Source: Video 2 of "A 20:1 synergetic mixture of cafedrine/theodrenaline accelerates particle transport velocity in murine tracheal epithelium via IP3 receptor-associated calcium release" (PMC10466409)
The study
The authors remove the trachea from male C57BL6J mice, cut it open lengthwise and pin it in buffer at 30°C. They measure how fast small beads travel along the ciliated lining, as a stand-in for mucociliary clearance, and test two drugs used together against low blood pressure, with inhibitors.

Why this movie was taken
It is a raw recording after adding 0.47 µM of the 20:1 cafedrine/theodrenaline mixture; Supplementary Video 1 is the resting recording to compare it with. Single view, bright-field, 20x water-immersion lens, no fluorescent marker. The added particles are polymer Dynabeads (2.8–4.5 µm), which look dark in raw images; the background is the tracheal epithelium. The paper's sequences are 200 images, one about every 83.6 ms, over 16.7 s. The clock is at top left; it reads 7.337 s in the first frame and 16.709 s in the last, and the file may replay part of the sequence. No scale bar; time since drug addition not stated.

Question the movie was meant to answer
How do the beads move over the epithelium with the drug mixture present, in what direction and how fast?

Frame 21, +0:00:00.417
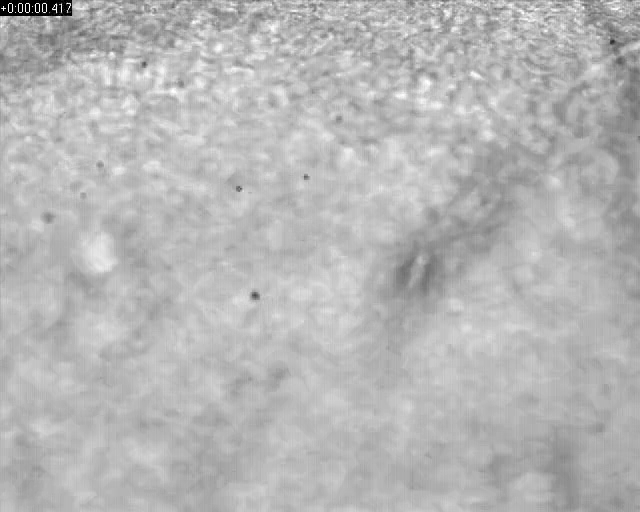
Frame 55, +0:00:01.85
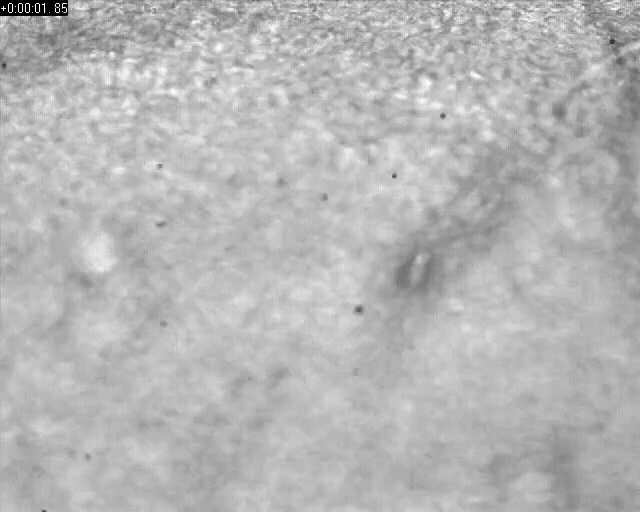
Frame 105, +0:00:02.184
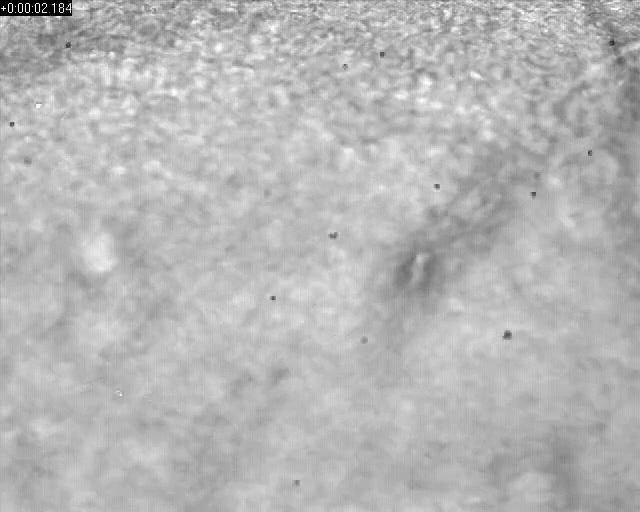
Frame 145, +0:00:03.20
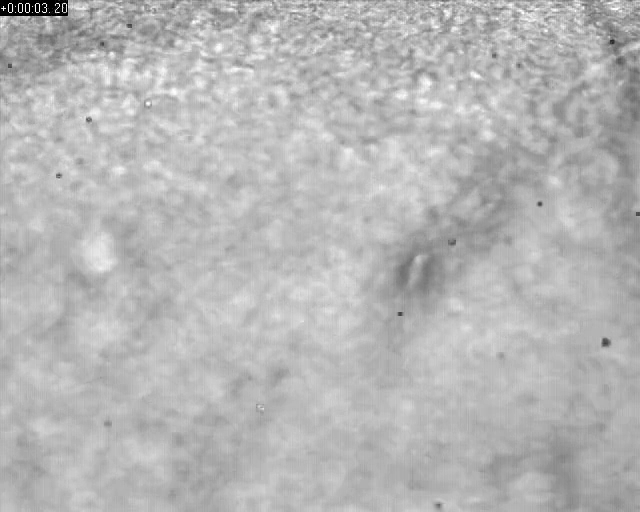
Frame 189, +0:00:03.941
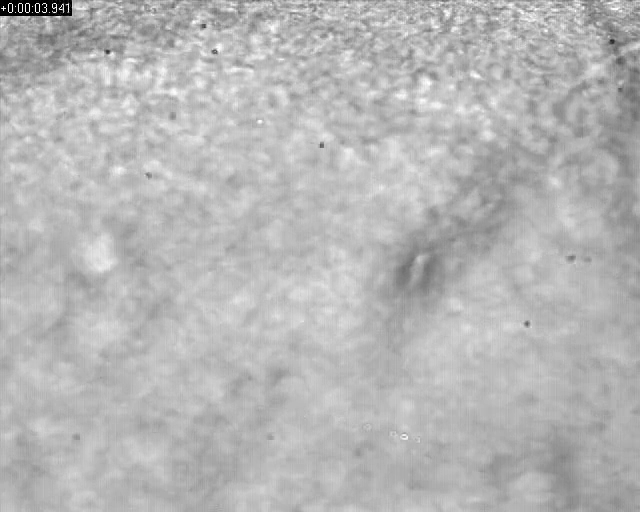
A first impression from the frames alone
Speed-up over rest fades within 17 s, on the time scale of a bath coming to rest. Seen in frames: the typical bead falls from about 27 to about 11 diameters per second, and individual beads slow as they travel, so changing bead samples alone cannot explain it. From the notes, the resting pace in this field is about 9, so most of the excess is lost within the recording. Established physics: a stirred layer of water a few millimetres deep loses its motion by viscosity over seconds to roughly ten seconds. Inference: a residual current from adding drug and beads would fade at about this rate, so the measured gain would depend on when the 17 s window starts. A brief ciliary response that fades quickly, or beads settling to another height, is still possible. Bath depth and time since addition are not stated.

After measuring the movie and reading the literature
Bath current probably swells speeds in example movie
In the one movie shown as the drug speed-up, beads across the field slow more than twofold within 12 seconds while their sideways drift stays about the same, and the resting movie shows a smaller unsteady swing of the same kind, so a passing bath current, rather than the cilia alone, probably explains much of the early speed; no movie with stopped cilia exists to prove it.

What cannot be settled comes first: no recording over arrested cilia, no bead heights and no beat frequency are available, so the cause of the slowing is inferred from one drug movie and one resting movie.

The slowing itself is real. The clock runs evenly and the tissue does not move. Across 100 tracks, median speed falls from 154 to 67 px/s by 12-14 s. It is not a change of sample: 28 of 33 long tracks lose horizontal speed along their own path, and horizontal velocity is lower later in 15 of 15 matched boxes.

The fall is mostly in one component. At matched positions mean horizontal velocity goes from 137 to 72 px/s, while vertical velocity goes from 14.4 to 18.0 and is lower in only 3 of 15 boxes; slower beating along a fixed direction predicts 7.7. Heading turns about 9 degrees after position is allowed for. A horizontal current over steadier ciliary drift fits this.

Several measurements disagree. Per bead, heading steepens in only 20 of 33. Lower-field beads lose some vertical velocity along their paths. A gain model fits horizontal velocity better, an additive one vertical velocity. I put the current at about 0.7 rather than higher, and a fading ciliary response at 0.15.

The resting movie is unsteady too, but rises before it falls: 51, 82, 39 px/s in the lower field, with heading steeper in 10 of 12 boxes during the fall. So the first reader's specific cause, stirring that dies away after addition, is not established; convection or a slow swirl would do as well.

All nine figures and the supplement were opened. They plot one mean per 17-s sequence, never speed within it. The mixture's rise takes many minutes, lasts, and is absent under ICI, CGP and 2-APB although drug is added there too. A current of seconds cannot make that, so the study's conclusion is not overturned.

The example pair is weakened. The drug movie exceeds rest 2.56-fold at 0-6 s but 1.25-fold at 11-17 s, still faster in 12 of 14 boxes, and that remainder may be ciliary.

The nearest paper opened, PMC2654158, uses the same assay and shows true beat-driven speed-up; I found no paper reporting this confound, which is ordinary fluid physics. I class it as an artefact. Arrested-cilia controls, bead height against speed, and high-speed beat imaging would decide.

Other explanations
1. Residual current from adding drug or beads, decaying viscously (first reader's cause): about 0.35 as the source of the current. For: plausible timescale; a method paper from the same group line adds beads before each measurement. Against: near-linear fall, and the resting movie rises before it falls. In Figures 3A, 4A and 7A the mixture added under a blocker leaves mean PTV flat, so addition alone does not lift the 3-min averages; this does not test the first seconds. Convection in the heated 2-mL dish, lens movement, vibration and draught are equally open.

2. A brief ciliary response that fades: about 0.15. For: beads slow together; the within-bead vy fall and the gain fit to vx. Against: vy is kept in 12 of 15 matched boxes; the mixture's group curve rises over about 18 min and stays high. Beat frequency not readable; the flicker spectrum is uninformative.

3. A turn or uneven change in ciliary drive, or mixed gain and current: about 0.1; would need beat imaging.

4. Beads settling to another height: about 0.05. Newly entering beads are slow too and Video 1 beads speed up first; height was not measured.

5. Tracking, clock, replay or drift artefact: below 0.02. A change in bead sample or position alone is rejected by 28 of 33 slowing beads and 15 of 15 boxes.

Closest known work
Nearest: PMC2654158 (opened, matching passages). Same 20x dip-in bead assay in submerged mouse trachea; serotonin raises beat frequency 8.9 to 17 Hz and bead speed 39 to 83 um/s, so a real ciliary speed-up of this size exists. No within-recording speed in the passages seen.
PMC10466409 (source, opened): same movies, one averaged speed per sequence.
PMC3953516 (opened, matching passages): same 200-image sequences, beads added before each measurement; no match for convection, turbulence or fluctuation.
PMC11415866, PMC11816908 (opened, matching passages): same assay with other drugs; no bath-flow caveat in passages seen; plateaus reported in the second.
PMC5510807, PMC5145217 (opened by keyword): no match for convection or drift.
Left as new: only the within-sequence measurement in this movie pair. That bath currents carry tracers is general knowledge; seven searches... of which three on confounds and one on heated dishes, gave no direct report.

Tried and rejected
Replayed or irregular frames: rejected. First tracking script gave no output; rerun. Ciliary flicker: spectrum without a peak, frame-difference measure zero everywhere, both uninformative. Sharp against faint beads as height proxy: no consistent difference. Additive against gain model: split result. Per-bead heading: near chance (20/33, 18/29), does not support the current on its own. My earlier reading that nothing drug-related remains late is dropped: 12 of 14 boxes are still faster. No micrometre conversion, no scale bar.

